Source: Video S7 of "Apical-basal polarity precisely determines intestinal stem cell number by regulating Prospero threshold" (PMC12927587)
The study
The authors use lineage tracing and ex vivo live imaging of Drosophila pupal midguts to ask how polarity proteins and the cell-fate factor Prospero (Pros) set the number of intestinal stem cells.

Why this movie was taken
It follows a pupal intestinal stem cell (pISC) in a midgut where the polarity kinase aPKC is knocked down by RNAi in the esg-expressing stem cell lineage. Red is membrane-targeted tdTomato, marking cells of that lineage; green is Pros tagged with GFP at its own gene. Left panel: red and green merged; right panel: the same field, green only. Dissected guts were held in gelatin-based medium and imaged by confocal microscopy as z stacks about every 60 s at 25°C. The printed clock runs from 0 to about 1 h 59 min 38 s. Scale bar 10 µm.

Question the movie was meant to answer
When aPKC is reduced, where is Pros before, during and after pISC division, and how do its levels in the two daughters compare over time?

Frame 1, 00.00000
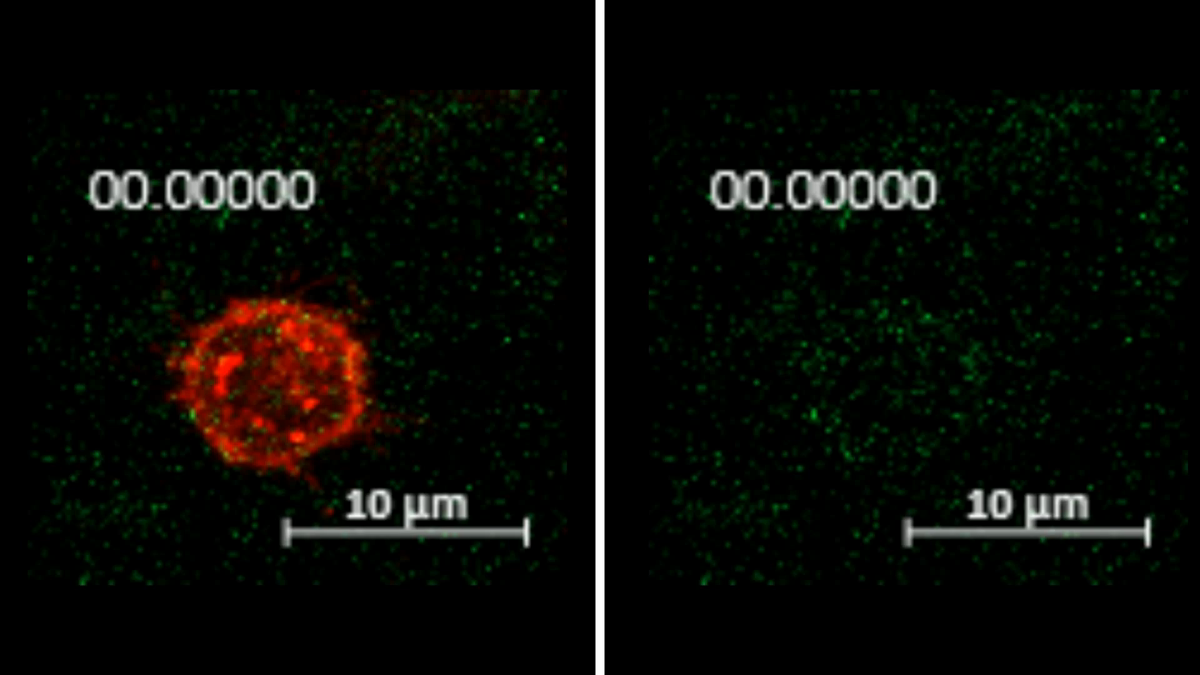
The cell being filmed is a pupal intestinal stem cell (pISC), one of the progenitors that build the adult fly midgut's stem cell pool. Some pISC divisions produce one daughter that remains a stem cell and another that becomes a hormone-secreting enteroendocrine cell. Prospero, a transcription factor, drives that second fate, and earlier work in the pupal gut reported that it can be partitioned unequally at mitosis. In neuroblasts, the kinase aPKC works at the apical cortex to push fate determinants such as Prospero's adaptor Miranda to the opposite side. The experiment asks whether a pISC with reduced aPKC still confines Prospero to one side and one daughter, or whether both inherit it or later build it up.

At the start there is one undivided cell, about 7–8 µm across. Membrane tdTomato outlines a nearly spherical cortex with fine projections and marks internal puncta, probably endosomes or other internal membranes. The rounding fits a cell in or approaching mitosis, and the projections could be retraction fibres, but without a DNA or spindle marker the stage is a guess. Pros-GFP barely rises above background, with no clear nuclear pool or cortical crescent, so Prospero is either very low or below detection.

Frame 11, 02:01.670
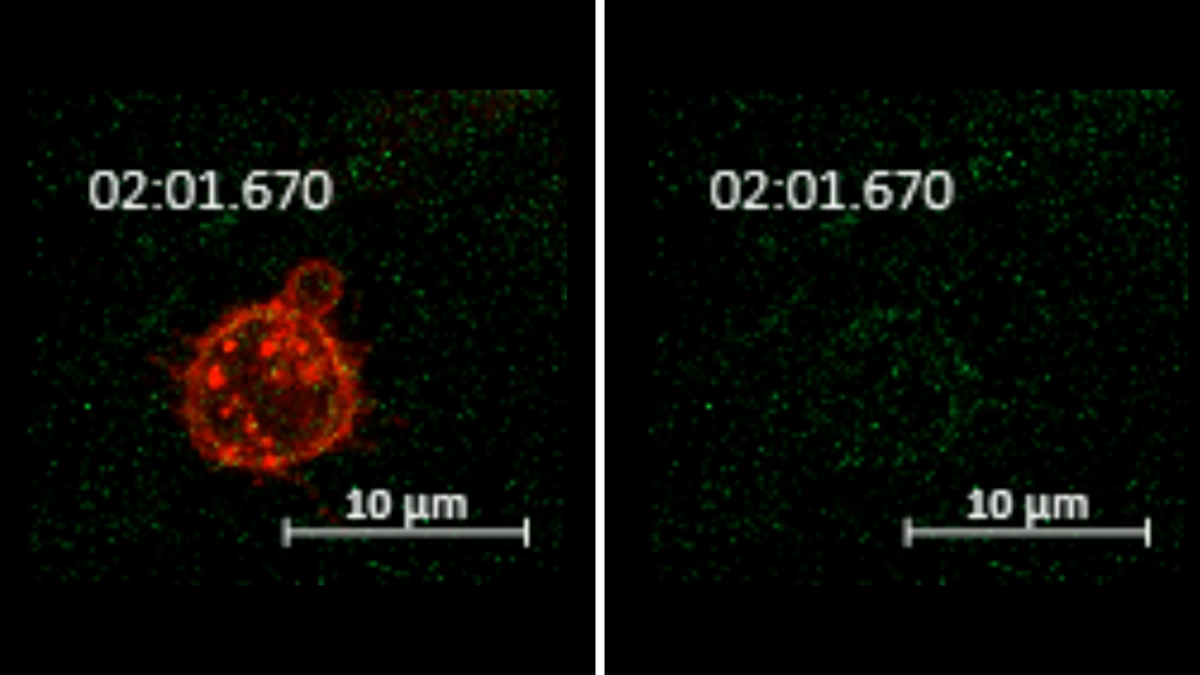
The pISC has pushed out a membrane bleb, probably because pressure inside the rounded cell drove the plasma membrane outward where the actin cortex was weak or had lost its grip. Membrane tdTomato shows a smooth, hollow sphere about 2 µm across, joined to the cell body by a narrow base. It was absent at about 1 min and is present at about 2 min, fast enough for pressure-driven blebbing. The main body remains a single sphere with no furrow, so this is not yet a division and the bleb is not a small daughter. In other cells, blebs often form near the poles around anaphase and relieve pressure, which would fit a mitotic cell here, but stress from culture could also cause one.

The internal puncta have rearranged, leaving a clearer off-centre zone that may be occupied by the spindle or chromosomes. Pros-GFP is still close to background, with no convincing crescent and no enrichment in the bleb.

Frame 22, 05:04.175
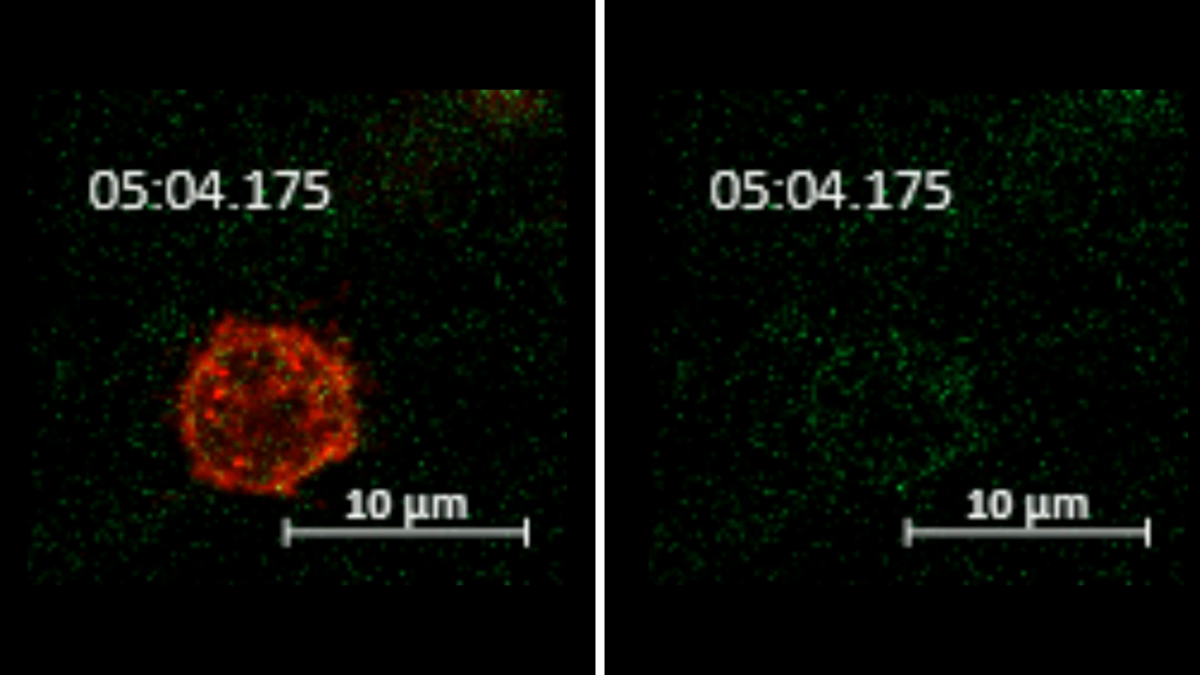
The pISC has pulled its bleb back in, probably because actin and myosin reassembled under the detached membrane and contracted. The bleb has become a low, broad-based dome by about 3 min and a small bump by 4 min, and by 5 min it has merged into the body. That graded retraction over two to three minutes fits a typical bleb cycle and rules out a pinched-off fragment, though the cortical actin itself is unlabelled. By 5 min the outline is a little more angular, with low bulges, so cortical tension may still be uneven.

The cell has neither elongated nor furrowed three minutes after the bleb, which weakens the earlier link to anaphase; an earlier mitotic stage or culture stress fits better. The large membrane puncta look fewer and smaller, through trafficking or a shift in focus.

Pros-GFP shows at most a faint ring along the cortex, with no stable crescent. It could be weak cortical Prospero or tdTomato bleed-through.

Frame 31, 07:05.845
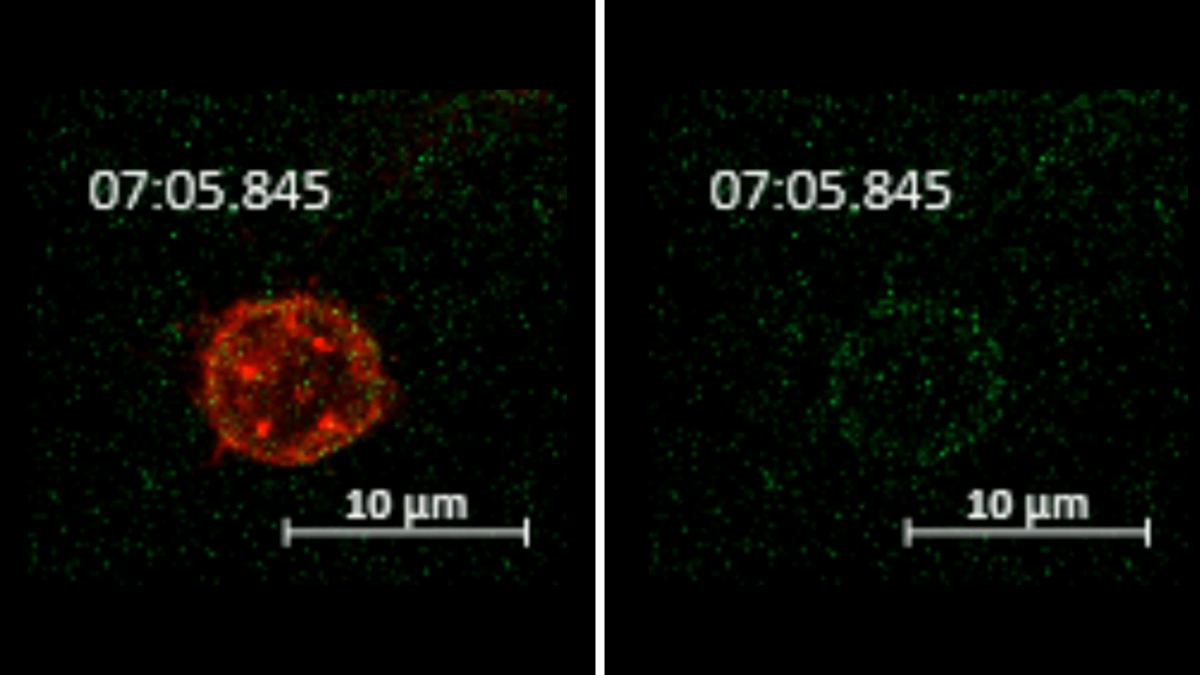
The pISC is still a single round cell, with Prospero probably present in small amounts around its whole cortex. Pros-GFP forms a faint ring at both about 6 and 7 min, clearly above the cell interior. The membrane puncta, about twice as bright in tdTomato as the cortex, show no more Pros-GFP than the ring does, which argues against the bleed-through explanation I raised earlier. From 5 to 7 min the ring is slightly brighter on one side, roughly the flank that now bulges, but the other side is not empty as it would be in a tight crescent, and no nuclear pool stands out. Reduced aPKC could leave Prospero spread around the cortex, but a single cell before division cannot show that.

Four or five large puncta now sit around a clearer centre, so their earlier apparent loss was probably a focus shift or temporary, with endosomes possibly clustering or fusing. Spindle and chromosomes may be excluding them from the middle. A small pointed bulge on one flank and persistent thin fibres suggest local cortical tension or adhesion, with no elongation or furrow yet.

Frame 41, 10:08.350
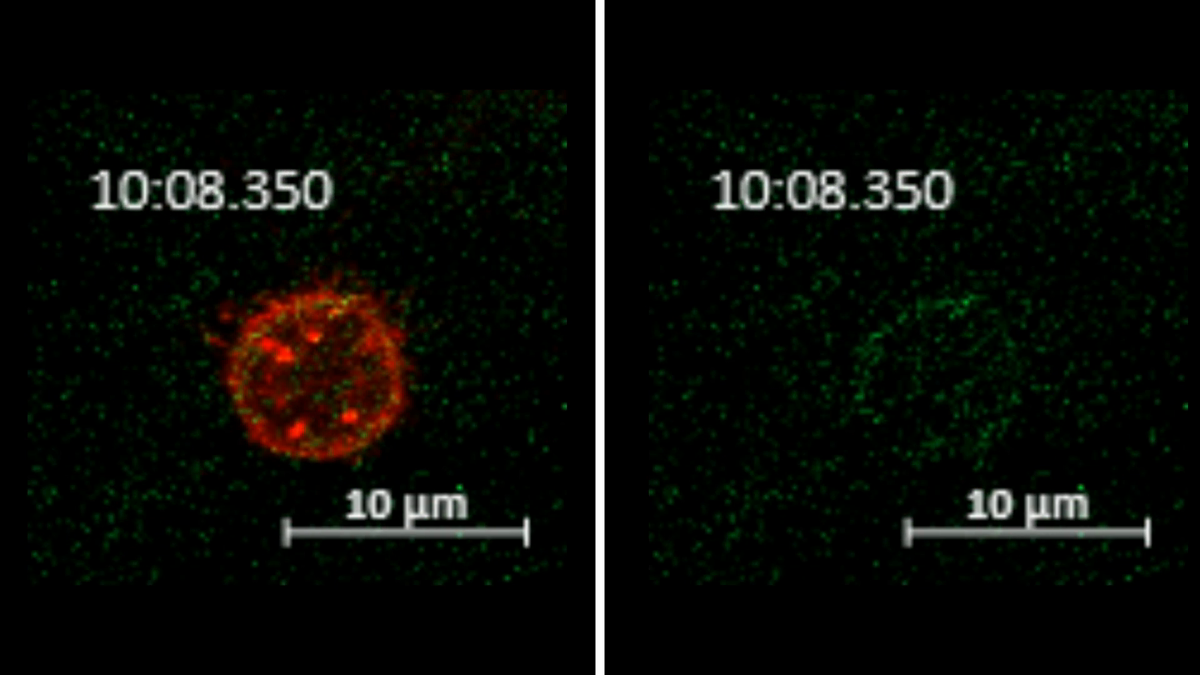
The pISC has pulled in another small protrusion and is round again, still undivided. The pointed bulge on its flank persists at about 8 min, is gone by 9 min, and the outline is smooth and about 7–8 µm across at 10 min. As with the first bleb, actomyosin contraction probably restored the cortex. Ten minutes of rounding without elongation or a furrow fits a cell before anaphase, although a cell rounded by culture stress could look the same.

The membrane puncta now lie in two loose groups on opposite sides of a clearer middle. Endosomes drawn toward two spindle poles could produce this, but a single arrangement of mobile vesicles, without a spindle marker, is weak evidence.

Prospero stays on the cortex as a faint ring, at least twice as bright above background as the cell interior. The slight one-sided bias of 5–7 min is gone: by 8 min the ring is even, and the patchy arc at 10 min is no brighter on average than the opposite side. In other pupal midguts Pros-GFP gathers at the basal side of a dividing pISC (PMC10701448), and in neuroblasts blocking aPKC spreads Prospero's adaptor Miranda evenly around the cortex (PMC5783611). An even ring would fit reduced aPKC, but the signal is weak and the mitotic stage is unmarked.

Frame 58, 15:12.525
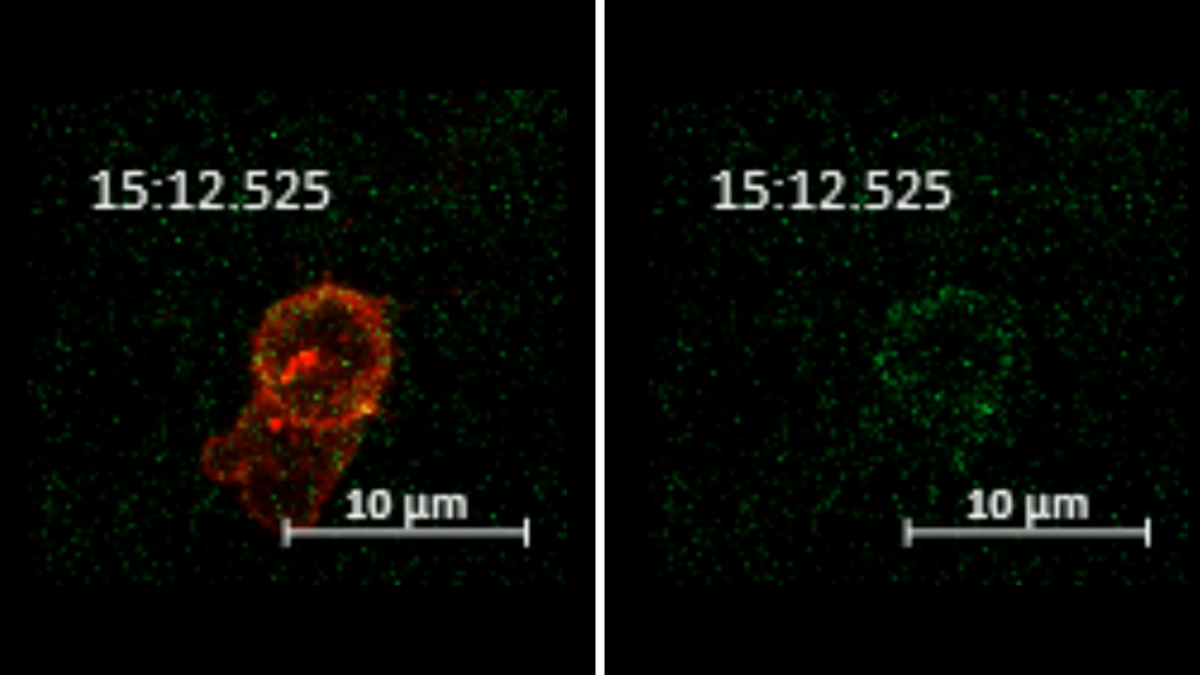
The pISC has abruptly changed shape, probably entering anaphase and early cytokinesis, though a very large bleb could look similar. It stays round to about 13 min, with a brief low bulge on one flank. By 14 min two membrane-bounded lobes emerge beside that site, and by 15 min the larger is 4–5 µm across, with a 2 µm bleb on its side. Meanwhile the round body shrinks from about 7.5 to 6 µm, roughly half its volume if spherical, so cytoplasm has probably moved into the lobe. Membrane tdTomato runs between body and lobe, which favours a forming division plane, but overlap in depth could mimic it, and no symmetrical furrow is resolved.

Large puncta have merged or lined up inside the body, with one near the junction.

Prospero appears richer in the round body than in the lobe at both 14 and 15 min. It still rings the body's cortex, and at 15 min Pros-GFP there is about three and a half times the lobe's, while tdTomato is only about twice as bright. Focus can therefore explain part of the difference but probably not all of it. The lobe's signal is close to background, so this is a first hint of unequal inheritance and not proof.

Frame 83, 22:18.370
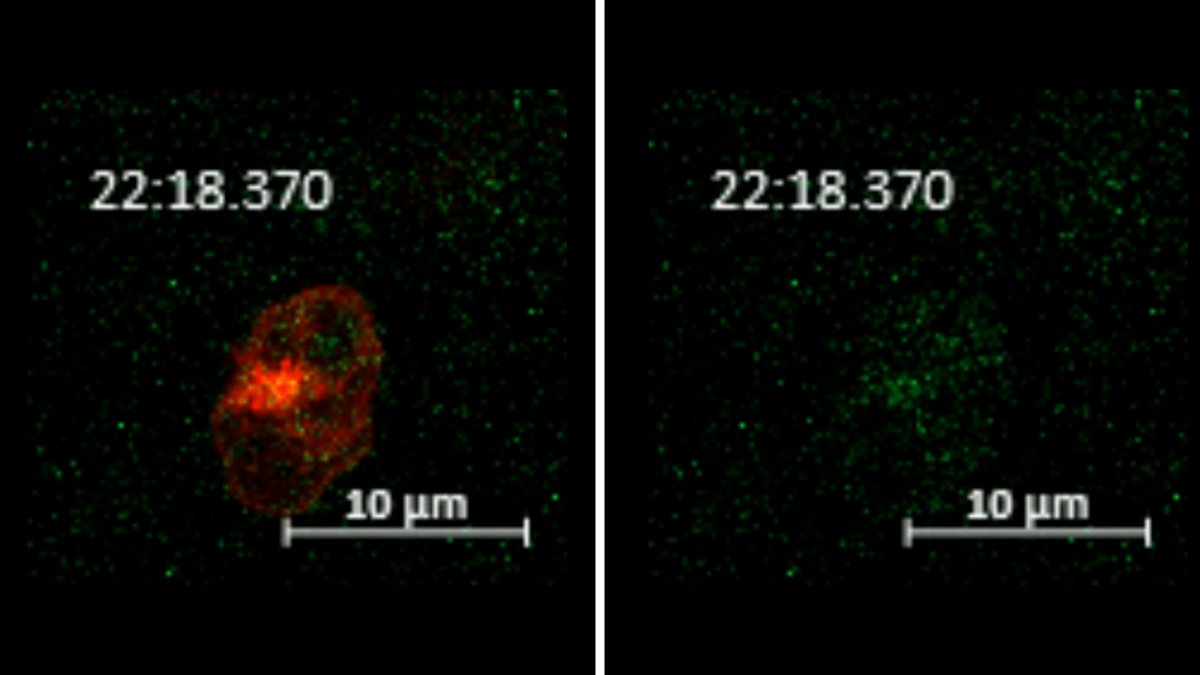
The pISC is probably completing cytokinesis, since the lobe has outlasted this cell's earlier blebs and now looks like a second daughter. Its side bleb is withdrawn by 17 min, leaving a smooth ovoid that persists for more than five minutes, whereas the first bleb collapsed within three. From 18 min, tdTomato-rich membrane gathers at the junction, and by 22 min it forms one dense cluster there. In other dividing cells, recycling endosomes deliver membrane to the furrow and midbody, which could explain this. By then the pair is broader and more compact, as expected when daughters lose mitotic rounding and press together. Abscission is not resolved, and a lobe being drawn back remains possible.

Prospero stays richer in the round body through 16–19 min, around its cortex and most of all on the side facing the junction, with Pros-GFP roughly 2.5–5 times the lobe's against a twofold difference in tdTomato. The persistence for five minutes makes some inequality between the daughters more likely, though the lobe is so near background that its size is uncertain. By about 22 min the ring has dissolved into diffuse signal with a slightly brighter patch over the membrane cluster, where bleed-through is again plausible. Dim zones on both sides of the junction may be re-forming nuclei, but neither holds a clear Pros-GFP pool yet.

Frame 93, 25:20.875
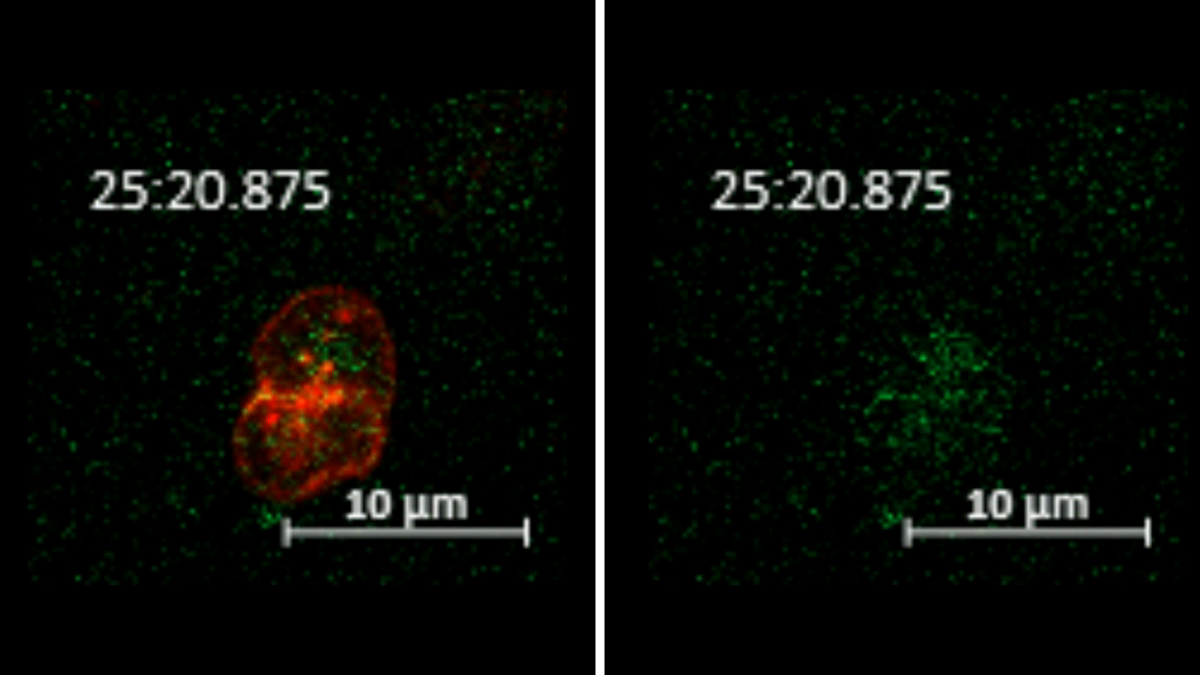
The pISC now looks divided into two daughters, and Prospero may be starting to collect in a nucleus. By 25 min tdTomato forms a nearly continuous partition between two similarly sized lobes, with a notch where it meets the outer cortex, so retraction of a bleb is now unlikely. The dense membrane cluster spreads into a band along this interface from 23 min, and separate puncta lie on both sides, as expected if endosomes are delivering membrane to the new contact and redistributing. Abscission is still unresolved.

Pros-GFP rises modestly, and by 25 min it forms a patch about 2 µm across in a tdTomato-poor zone of the smoother-outlined daughter, probably its re-forming nucleus. Bleed-through explains this patch poorly. The sister has weaker, diffuse signal without a clear nuclear pool. That could reflect unequal inheritance, earlier nuclear import in one daughter, or a sister nucleus out of focus, so one faint difference does not yet establish asymmetry.

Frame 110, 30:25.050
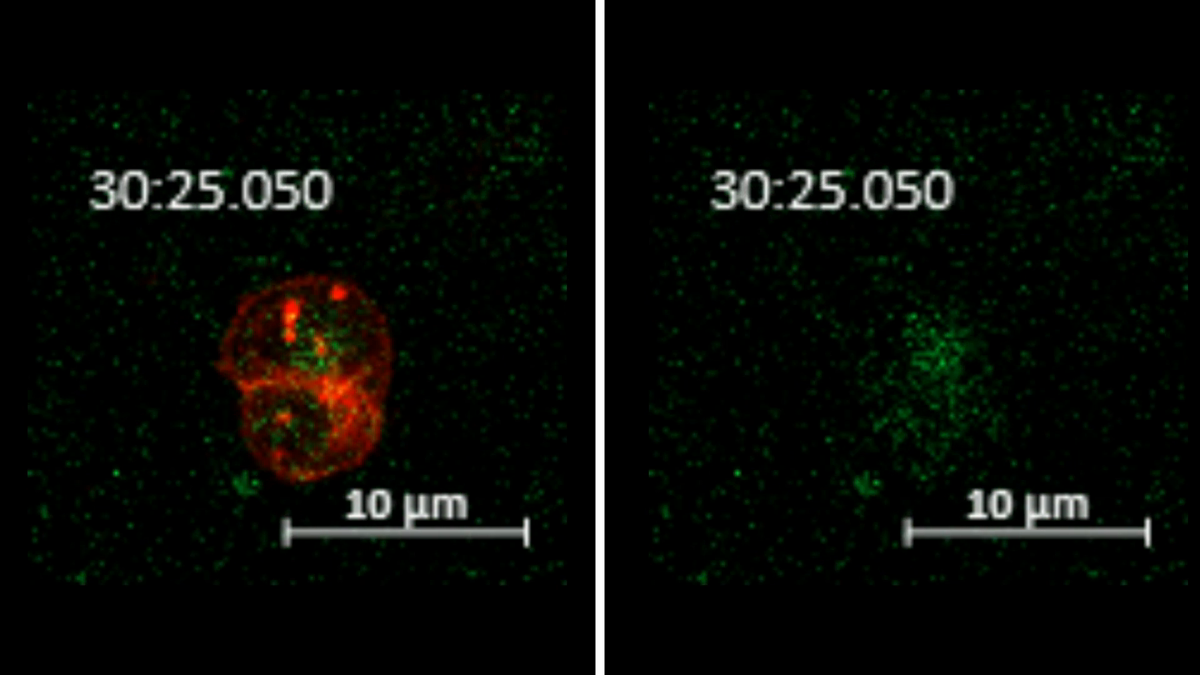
The two daughters are settling into separate cells, and Prospero is probably still collecting in one nucleus. The Pros-GFP patch in the smoother-outlined daughter persists for five minutes in the same tdTomato-poor region, which makes noise an unlikely explanation and supports nuclear import, though no sharp nuclear border is resolved. The sister now has its own membrane-poor zone about 3 µm across, probably its nucleus, containing weaker, scattered Pros-GFP. Seeing both zones together makes focus a less complete explanation for the difference, but Prospero seems present in both daughters, and a lag in import could still produce the inequality.

The Prospero-richer daughter also pushes out a small protrusion beside the junction at about 27 min. By 28 min it has become two ragged points, and by 30 min it is nearly withdrawn, so its cortex probably remains mechanically active after division. The partition persists as a continuous curve, with tdTomato concentrated toward one end, strengthening the case for two daughters; abscission remains unresolved.

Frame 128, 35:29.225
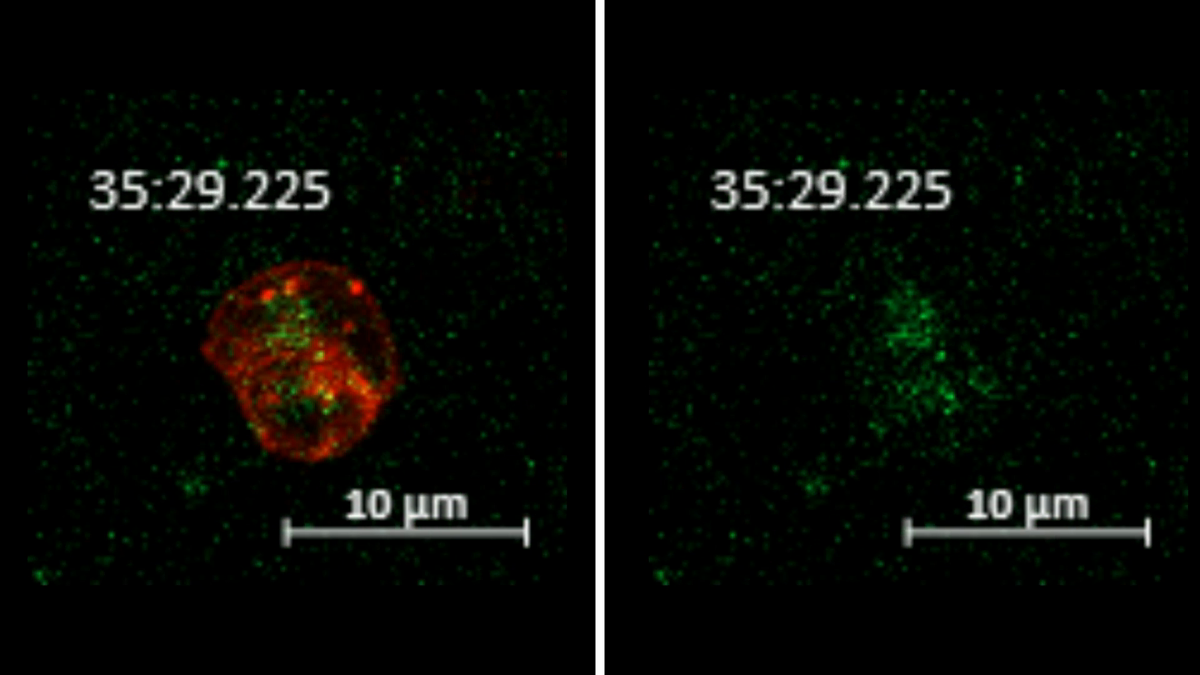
Both daughters now contain Prospero, but the first Prospero-positive daughter remains the richer one. Its Pros-GFP patch stays in its membrane-poor zone, and in the sister weaker signal fills much of the corresponding zone from about 32 min. Nuclear pools measured minute by minute differ by about one and a half times from 32 to 35 min, always in the same direction, compared with nearly twofold at 28–30 min. The narrowing fits a sister that imports or makes Prospero a little later. The remaining difference could come from unequal inheritance, since this daughter formed from the round body that carried more cortical Prospero. By 35 min part of the sister's signal overlaps tdTomato-rich membrane near the interface, so that part may not be nuclear.

Total Pros-GFP in the pair is now about 40% above its level during cytokinesis while tdTomato fades, so the cells are probably also making new Prospero.

The first daughter broadens from about 7 to 8 µm, probably spreading over its sister as mitotic rounding relaxes. The partition loses its crisp line, as a tilted contact would. A protrusion beside the junction peaks at about 33 min and shrinks to a blunt corner by 35, so the cortex there remains active.

